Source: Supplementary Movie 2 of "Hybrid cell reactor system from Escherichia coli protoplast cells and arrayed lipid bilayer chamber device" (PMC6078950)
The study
The authors place E. coli protoplasts (outer membrane and most of the cell wall removed, plasma membrane exposed) on a glass and fluoropolymer device with an array of micron-sized round chambers, each sealed on top by an artificial lipid bilayer. A protoplast that fuses with the bilayer empties its contents into the chamber, giving a "hybrid cell". They then test which living functions remain.

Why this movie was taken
It is part of long cultivation on the microscope stage to follow the membrane of such structures. Bright-field and GFPuv fluorescence (green, protein made by the protoplasts) are merged. The round outlines in the regular array are chambers, typically about 4 µm wide and 2 µm deep. No dye marked the chamber solution or bilayer, so whether the green structure is a hybrid cell or an unfused protoplast sitting in a chamber is not certain. One image every 6 min, stated as more than 10 h, played at 10 frames per s; the file has 98 frames. Scale bar (cyan) 5 µm.

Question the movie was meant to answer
What, if anything, happens to the shape and size of the GFPuv-containing structure and its membrane over hours of cultivation?

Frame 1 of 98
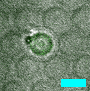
The system is an *E. coli* protoplast, or the hybrid cell made from one, on an array of lipid-sealed microchambers. Without its outer membrane and most of its wall, the cell has lost the mesh that normally bears turgor and enforces a rod. Membrane tension and osmotic balance then set its shape, which favours a sphere. If the plasma membrane fuses with the bilayer, cytoplasm, ribosomes, DNA and GFPuv should empty into the chamber, and the cell's membrane should join the lid. If it does not fuse, the protoplast simply keeps its contents inside its own membrane. Long cultivation asks whether the membrane can still expand, which would require lipid synthesis and insertion, or added lipid from outside, as well as water uptake.

At the start, the GFPuv-containing body is nearly circular and about 4.5 µm across, far wider than a normal *E. coli* rod (about 1 µm). That fits either an already enlarged protoplast or contents filling a chamber, so the outline alone cannot decide. GFPuv is weak but concentrated within this boundary, suggesting that the enclosing barrier retains protein. A dark body about 1.4 µm wide touches its edge; it could be a small protoplast, a vesicle or debris. Neighbouring chambers show no comparable GFPuv-filled body.

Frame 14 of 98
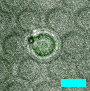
The system held steady for about 78 minutes. The GFPuv-containing body stayed round at about 4.5 µm, and its GFPuv signal neither rose clearly nor drained away. Its barrier has therefore not ruptured, and water entry and loss are probably close to balanced. Healthy walled *E. coli* in rich medium could double several times in this period, so membrane and volume growth here is either stalled or too slow to see. A 5% change in diameter, about 10% in the area of a sphere, could be missed.

The body kept its place in the array as the whole field drifted, and it occupies a position where the repeating pattern would put a chamber. It is thus probably held in or on that chamber, which fits both a hybrid cell and a trapped protoplast. The small dark body stayed at the same point on the edge without visibly merging or separating, suggesting that it is attached or wedged there.

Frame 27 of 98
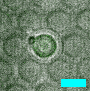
The enclosing barrier has now kept the GFPuv-containing body intact for about 2.6 hours, with no visible growth. Its main circle remains about 4.7 to 4.9 µm across, with no new bulge or division furrow, so water balance and membrane area are probably close to steady. If it is roughly spherical, a missed 10% gain in area would still mean an average area-doubling time near 19 hours or longer. Giant *E. coli* protoplasts cultured with ampicillin double their volume in about 1.1 hours (PMC6463199), so this body is far slower. It could instead be in a lag, with lipid synthesis or volume gain yet to begin. GFPuv has slipped by roughly 14% since the start, gradually and without a step. Bleaching by repeated exposure or a slow seep would both do this; new synthesis, if any, does not keep up.

The small attached body holds its position without clear enlargement, so fusion and budding are both unsupported. A refractile patch above it has shifted outward by roughly 1 µm. It may be loosely attached lipid or debris, but a focus change could contribute, as it could to the broader dark rim.

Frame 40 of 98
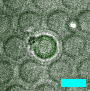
The GFPuv-containing body is still sealed and round at about 3.9 hours, and any growth remains too small to establish. Its dark outline now measures about 4.8 to 5.0 µm, against roughly 4.7 to 4.9 µm before. That could be the first slow gain in membrane and volume, but the neighbouring chamber rims have also sharpened, so a focus change could produce the same difference. GFPuv stays within the boundary but is now about 20% below its starting level. The fall is smooth, so bleaching is the simplest reading; a rupture would have emptied it, though a slow seep cannot be excluded.

The small attached body has lost its clear ring shape and become an irregular dark patch, still at the same contact site. It may be flattening against its larger neighbour, collapsing or tilting out of focus. No open neck or transfer of contents is visible, so fusion remains unproven. A highly refractile particle appeared briefly against the body's edge and was then gone, leaving the outline intact. It was probably drifting debris or lipid rather than membrane shed by the cell.

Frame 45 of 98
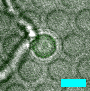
The GFPuv-containing body has withstood contact from an outside structure at about 4.4 hours, without bursting, leaking or visibly moving out of its place in the array. A strand roughly 1 µm wide, highly refractile and without evident GFPuv, was absent until it appeared over the neighbouring chamber. Within the next 6 minutes it advanced about 5 µm and now bends sharply at the body's edge, where the small attached body sits. Because it came from beyond the body, it is not an outgrowth of this membrane. It is probably a drifting lipid tubule or fold, although a fibre, a filamentous cell or a moving fluid boundary could look similar.

The kink suggests that the strand has caught on the body or its attachment, which would need a firmly held structure. A lipid strand could in principle donate membrane by fusing, but the main circle is still about 4.7 µm and nothing shows fusion or growth. The small body is now obscured, so its fate cannot be read.

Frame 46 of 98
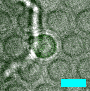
The outside strand has moved onto the near side of the GFPuv-containing body at about 4.5 hours, and the body still holds its place and its protein. The strand's upper arm swept nearly 3 µm closer in 6 minutes, and its path now overlaps the body's edge, where the dark rim is broken by refractile material. That gap is probably the strand lying over or under the membrane rather than a tear, because GFPuv persists inside and the far edge keeps its curve. Fusion cannot be excluded where the rim is hidden.

This weakens my earlier idea that the strand had caught firmly at the kink. A lipid fold sliding in another plane, or a moving lipid or fluid boundary slowed at the body, fits better. The chamber it crossed still shows its outline, but that cannot reveal whether its bilayer lid survived. A dark patch has reappeared beside the contact; it may be the small attached body or the strand's optical edge. The visible arc gives no evidence of growth.

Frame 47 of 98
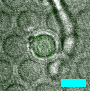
The GFPuv-containing body has come through the strand's passage intact at about 4.6 hours. Its rim is continuous again where refractile material broke it 6 minutes ago, so that gap was overlap rather than a tear or lasting fusion. The outline is still round at about 4.7 to 4.8 µm with GFPuv inside, giving no sign that the membrane gained lipid or lost contents.

A similar strand now lies on the body's far side, about 6 to 7 µm from its previous path. If it is the same one, it probably swept over the body in a higher plane, as loose lipid or a fibre carried by flow would. The body stayed put, as expected if it is seated in or stuck to a chamber, though this does not separate a hybrid cell from a trapped protoplast.

The small attached body is visible again at its old contact site, so the dark patch there was probably not just the strand's optical edge. It too withstood the passage.

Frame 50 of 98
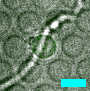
The GFPuv-containing body has taken repeated contact from the outside strand and is still sealed at about 4.9 hours. The strand first moved farther away, then came back and curved along the body's far edge, and now crosses directly over or under it. GFPuv persists on both sides of the crossing, and the visible arc still fits a circle of about 4.7 µm, so there is no sign of rupture, lipid uptake or growth.

This reversal makes my earlier picture of a strand swept by in one direction too simple. The strand is long and flexible, about 1 µm wide, and appears broken into segments with bends between them. A filament or chain of bacteria lacking evident GFPuv is now at least as plausible as a lipid tubule. Its curve around the body hints that the body stands above the chamber surface as an obstacle, although overlapping optical edges could mimic that. The small attached body seems to remain at its contact site.

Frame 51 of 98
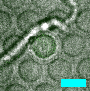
The GFPuv-containing body has come through a second pass of the strand at about 5.0 hours with its membrane barrier still closed. Where the strand lay across it 6 minutes ago, the rim is now traceable and the circle is still about 4.7 µm wide, with GFPuv inside. There is thus no sign of a tear, leak or added lipid, and no growth.

The strand's lower arm swung sideways by nearly 4 µm, while its brightest bead moved only about 2 µm. The strand therefore bends as it travels, probably carried by flow while partly held elsewhere. A filamentous cell or chain and a lipid tubule both remain possible. Because it passed right across, the body is not a barrier to it, which weakens my reading of the body as a raised obstacle; the strand probably slides in a higher plane.

A dark patch persists at the small body's contact site, but the strand's dark edge overlaps it, so its state is unclear.

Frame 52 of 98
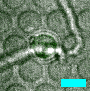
The GFPuv-containing body is being crossed again by the outside strand at about 5.1 hours, and its barrier shows no sign of giving way. GFPuv remains on both sides of the crossing, and the exposed arcs still fit a circle of about 4.6 to 4.7 µm. The hidden part of the rim cannot be judged, but nothing visible suggests rupture, lipid uptake or growth.

The strand's middle swung back by nearly 5 µm in 6 minutes, while its lower-left stretch barely moved. It therefore seems to pivot, which supports the idea that it is held somewhere and pushed by flow, although slow bending of its own is possible. Its segments and the gap near its sharp bend travelled together, which favours linked bacterial filaments over a smooth lipid tubule, without proving it.

The small attached body is clear of the strand and again shows a dark edge around a lighter centre at its old contact site. It has thus probably neither collapsed nor fused.

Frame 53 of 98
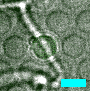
The GFPuv-containing body keeps its seat and its barrier at about 5.2 hours, although the outside strand has rearranged almost completely around it. The strand now crosses it diagonally. GFPuv persists on both sides of the crossing, and the exposed arcs still fit a circle of about 4.7 µm. Nothing visible suggests rupture, lipid uptake or growth.

The strand has left the chamber on the far side, whose outline is clear again. A new sharp bend lies beyond the body, and a broader, blurred stretch runs below it. The lower stretch no longer holds its earlier place, so my single-pivot idea now looks too simple. A long, loose chain tumbling in flow fits better, and straight segments joined at sharp kinks again favour bacterial filaments. More strand is in view, but its ends are not, so growth cannot be separated from drift.

A dark-edged patch remains at the small body's contact site, though the strand's edge partly overlaps it.

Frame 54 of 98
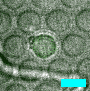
The GFPuv-containing body is free of the strand at about 5.3 hours, and its barrier has again stayed closed. The rim can be followed where the strand crossed 6 minutes ago, apart from the contact with the small attached body. GFPuv fills the interior, and the width is still about 4.6 to 4.7 µm. Repeated crossings have therefore left no visible tear, leak, lipid gain or growth.

The body sits midway between its two neighbouring chambers and is about as wide as they are. Its size may thus be set by the chamber wall, as expected for a hybrid cell, but a protoplast filling the chamber would look the same.

The strand's diagonal part has gone, leaving a broad, blurred stretch about 3 µm from the body, probably in another plane. Its sharp kinks are no longer visible, so they were poor evidence for bacterial filaments; a lipid tubule remains possible. The small body keeps its dark edge and lighter centre, so it is still separate.

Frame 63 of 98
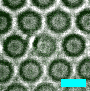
The GFPuv-containing body stayed sealed and round at about 4.7 µm until at least 6.0 hours, with the outside strand gone from its surroundings and no sign of growth. At 6.2 hours its rim and GFPuv both look weaker, as a leak might make them. But every neighbouring chamber gained a thick dark rim at the same time, so a change of focal plane is the simpler reading. A real loss within these last minutes cannot be excluded until the body is seen at its old focus.

The new focus shows that the body occupies one chamber position in the array, yet lacks the heavy rim of its neighbours. Its cytoplasm or membrane probably alters how light passes through that chamber, which supports a body in or directly over it, hybrid cell or trapped protoplast alike.

The small attached body kept its dark edge and separate outline until about 6.0 hours. Only a dark crescent beside a refractile streak now marks its contact site, too blurred to show fusion or detachment.

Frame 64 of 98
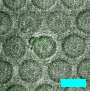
The GFPuv-containing body did not empty. At 6.3 hours its rim is sharp and closed again, GFPuv fills the interior at roughly nine tenths of its 6.1-hour signal, and the width is still about 4.7 µm. Protein lost through a large tear could hardly be remade and matured within 6 minutes, so the weakening at 6.2 hours was a focus change, as the simultaneous fading of the chambers' heavy rims confirms. The remaining deficit is close to the frame-to-frame scatter, so a small loss is possible but not shown. Membrane area and volume still show no measurable gain. GFPuv looks stronger along the dark rim, but the merge makes it easier to see there, so this is not evidence of membrane binding.

The body's edge is crisp while neighbouring chamber rims are faint. It therefore probably has its own refractile boundary, perhaps at a different height from the chamber edges, which weakens my idea that the chamber wall alone sets its size. A bulging membrane or a seated protoplast would both fit.

The small attached body again has a dark edge and lighter centre, with a boundary between it and its larger neighbour, so it neither detached nor visibly fused.

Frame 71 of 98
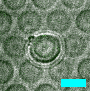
The GFPuv-containing body has begun to protrude to one side after six hours at a steady size. Between 6.3 and 7.0 hours its outer edge widened from about 4.7 to 6.1 by 5.5 µm, frame by frame from about 6.4 hours. The edge advanced 0.7 to 0.8 µm on one side but no more than about 0.2 µm on the opposite side, so this is a lopsided bulge rather than even swelling. Neighbouring chambers kept their size, so focus cannot explain it. It also advanced little at the small attached body, now darker and more compact, which may pin the membrane.

GFPuv has mostly not followed the membrane. It stays in a disc about 5 µm wide at the chamber's position, with at most a trace in the bulge, while its total has dropped by about a third in under an hour. Six hours before had cost only about a quarter. Dilution inside the wider outline would conserve the total, so protein is probably leaking out. Contents held in the chamber beneath a spreading membrane fit this better than a swelling, freely filled protoplast, though a wedged protoplast remains possible.

The inner ring about 4.3 µm wide is probably the chamber edge. A sphere would gain roughly 50% in area, far beyond the few percent a bilayer can stretch, so the membrane drew on folds, new synthesis or outside lipid, although flattening would need less.

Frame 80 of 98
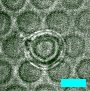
GFPuv is now reaching the chambers around the body, while the protruding membrane spreads over their edges. Between 7.2 and 7.9 hours a faint GFPuv signal built up along the walls of the nearest chambers, first two or three of the six, while more distant chambers with equally dark rims stayed blank. The original chamber meanwhile fell to about 40% of its 6.1-hour signal, and its centre emptied before its wall. Its barrier has therefore probably opened, and some protein has passed sideways, perhaps under the spreading membrane or through disturbed lids. In the companion movie of this study, GFPuv from one body entered two adjacent chambers in separate steps, so this looks like a fainter, slower version. Bleaching alone cannot light up neighbours.

By 7.9 hours the dark edge spans roughly 6.5 to 6.8 µm by 5.8 µm, against about 6.1 by 5.5 µm at 7.0 hours, still mostly on one side. Rims of the touching chambers darkened while distant ones did not, so the membrane or lids changed locally rather than the focus. The inner ring stayed near 4.4 µm and fixed in the array, which supports its reading as the chamber edge. Continued lipid supply with water entry could drive the spread, or a bulge could be flattening.

The small attached body shifted outward and around the edge by about 1 µm, probably carried by the moving membrane. It remains distinct, without visible fusion.

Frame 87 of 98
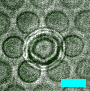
The protruding membrane has reached its widest extent and closed into a continuous rim, and the small attached body has disappeared from its edge. The outermost fringe grew from about 7.4 µm at 7.4 hours to 8.2 µm at 8.2 to 8.4 hours and is near 8.0 µm now, so spreading has stopped. Membrane supply, water entry or flattening onto the surface has probably run out. The lower margin is angular, with a corner pointing into the gap between two chambers, as if the spreading membrane were following the chamber openings.

The small body, still a dark knot on the edge at 8.1 hours, was missing 6 minutes later and did not return. A smooth rim has replaced the indented contact, as relaxation under membrane tension would produce. Fusion could do this, but so could detachment or slipping beneath the larger body. The chamber beside it sharpened over the next 20 minutes while distant chambers did not, so a general focus change is unlikely to hide it. Fusion of a 1.4 µm vesicle would add only about 5% to the area of a roughly 6.3 µm sphere, too little to verify by size.

The original chamber holds about a third of its 6.1-hour GFPuv, mostly along its wall. Most of the six touching chambers now carry a weak wall signal and distant ones do not, so protein has spread locally instead of simply fading.

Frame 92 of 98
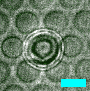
The protruding membrane has stopped spreading and by 9.1 hours has drawn back slightly into a closed, rounder outline. Its outermost fringe is 7.8 to 8.0 µm, against 8.0 to 8.2 µm half an hour earlier, and its dark edge is near 6.0 to 6.2 µm. The lower margin, angular before, now follows a more even curve, as membrane tension would produce once expansion ends. Membrane supply, or the water entry that inflates it, has probably run low, or some contents are still escaping. Slow upward bulging would be hard to see from above.

The inner ring thickened and its lighter centre narrowed from about 3.3 to 2.8 µm. Rims of some touching chambers faded a little while distant ones did not, so focus is not the whole reason; a more domed body refracting light could do the same. I was therefore too confident that this ring is simply the chamber edge.

The small attached body has not returned. GFPuv remains as a weak ring along the original chamber wall, at about a third of its 6.1-hour level, and the touching chambers keep their fainter wall signal. By now even distant chambers show a slight rise, so protein may be spreading further, or the imaging baseline has drifted. A closed outline therefore does not mean that protein was retained.

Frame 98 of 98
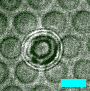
The GFPuv-containing body ends the movie, at about 9.7 hours, as a closed, rounded outline that no longer spreads. Its outermost fringe is about 7.8 µm, slightly inside its widest extent of about 8.2 µm, so lipid supply and water entry no longer widen it measurably, though upward bulging would be hidden.

From 9.5 hours a dark patch about 1 µm wide bridges the inner ring and the dark edge, shifts along the ring, then returns near its first position. Something may be moving under or against the membrane: the small attached body that slipped out of sight, drifting debris, or a fold. Small dark specks also pass nearby at this time, which favours debris, but nothing identifies it.

Overall, the membrane held its size for six hours, protruded to one side within about two, then stopped. Such a burst differs from steady protoplast growth and fits added lipid, unfolding or flattening with swelling at least as well as new synthesis. The original chamber keeps less than a third of its 6.1-hour GFPuv, mainly along its wall, while the touching chambers have gained some. GFPuv tied to the chamber rather than to the widening outline favours a hybrid cell whose seal opened to its neighbours, but a ruptured protoplast lying over the chamber is not excluded.

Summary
An *E. coli* protoplast lacks the wall that normally bears turgor, so membrane supply, membrane tension and water balance set its size and shape. Here a GFPuv-containing body, either a hybrid cell or a trapped protoplast, occupied one chamber position and stayed round at about 4.5 to 5.0 µm from 0 to about 6.3 hours. GFPuv declined smoothly by about a quarter in that time, probably by bleaching or a slow seep, with no step as a flexible outside strand crossed repeatedly at 4.5 to 5.2 hours. From 6.4 hours the membrane protruded to one side, reaching about 6.1 by 5.5 µm at 7.0 hours and its widest extent at about 8.2 hours. It then drew back slightly and was rounder by 9.1 hours. GFPuv mostly stayed at the chamber position instead of following the outline, and its total fell to about 40% of the 6.1-hour level by 7.9 hours and less than a third by the end. Meanwhile a weak GFPuv signal appeared along the walls of the nearest chambers but not, at first, of distant ones. A small attached body disappeared at about 8.2 hours.

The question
The movie answers this partly. The body kept its size for about six hours (frames 1 to 64), then formed a one-sided protrusion (from frame 65), widest near frames 83 to 85, and ended slightly smaller with a closed, round outline (frame 98). No division was seen. Widening is clear, but growth is not: height is unseen, and the final dark edge (roughly 6 µm) and outermost fringe (near 8 µm) give different widths. The membrane was not labelled, so synthesis, outside lipid, unfolding and flattening remain open. The enclosing barrier probably opened during protrusion, because GFPuv fell far faster than before while neighbours gained some. GFPuv fixed to the chamber favours a hybrid cell without proving it. This is one body, without a non-protruding control; in the companion movie GFPuv also entered two adjacent chambers, in abrupt steps.

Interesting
1. Protrusion came as a burst after a long lag, unlike giant *E. coli* protoplasts, which double in volume in about 1.1 hours (PMC6463199). A membrane reserve may have been released, lipid synthesis resumed, or the chamber seal given way. The timing is fairly certain, the cause is not. Confocal z-stacks with a membrane dye and a fatty-acid synthesis inhibitor such as cerulenin would help.

2. GFPuv reached nearest chambers as the membrane spread over their edges. The averaged signal is weak but clear; the route, under the membrane or through opened lids, is a guess. Calibrated GFPuv imaging, a dye in the chambers, and bleaching one chamber to watch for refilling would test it.

3. The small attached body moved outward and around the edge, then vanished within 6 minutes. It may have fused, detached or slipped beneath; fusion is a guess. Two-colour membrane and content dyes with faster imaging would decide. The outside strand left about an hour before protrusion began, so delayed lipid donation is very speculative.

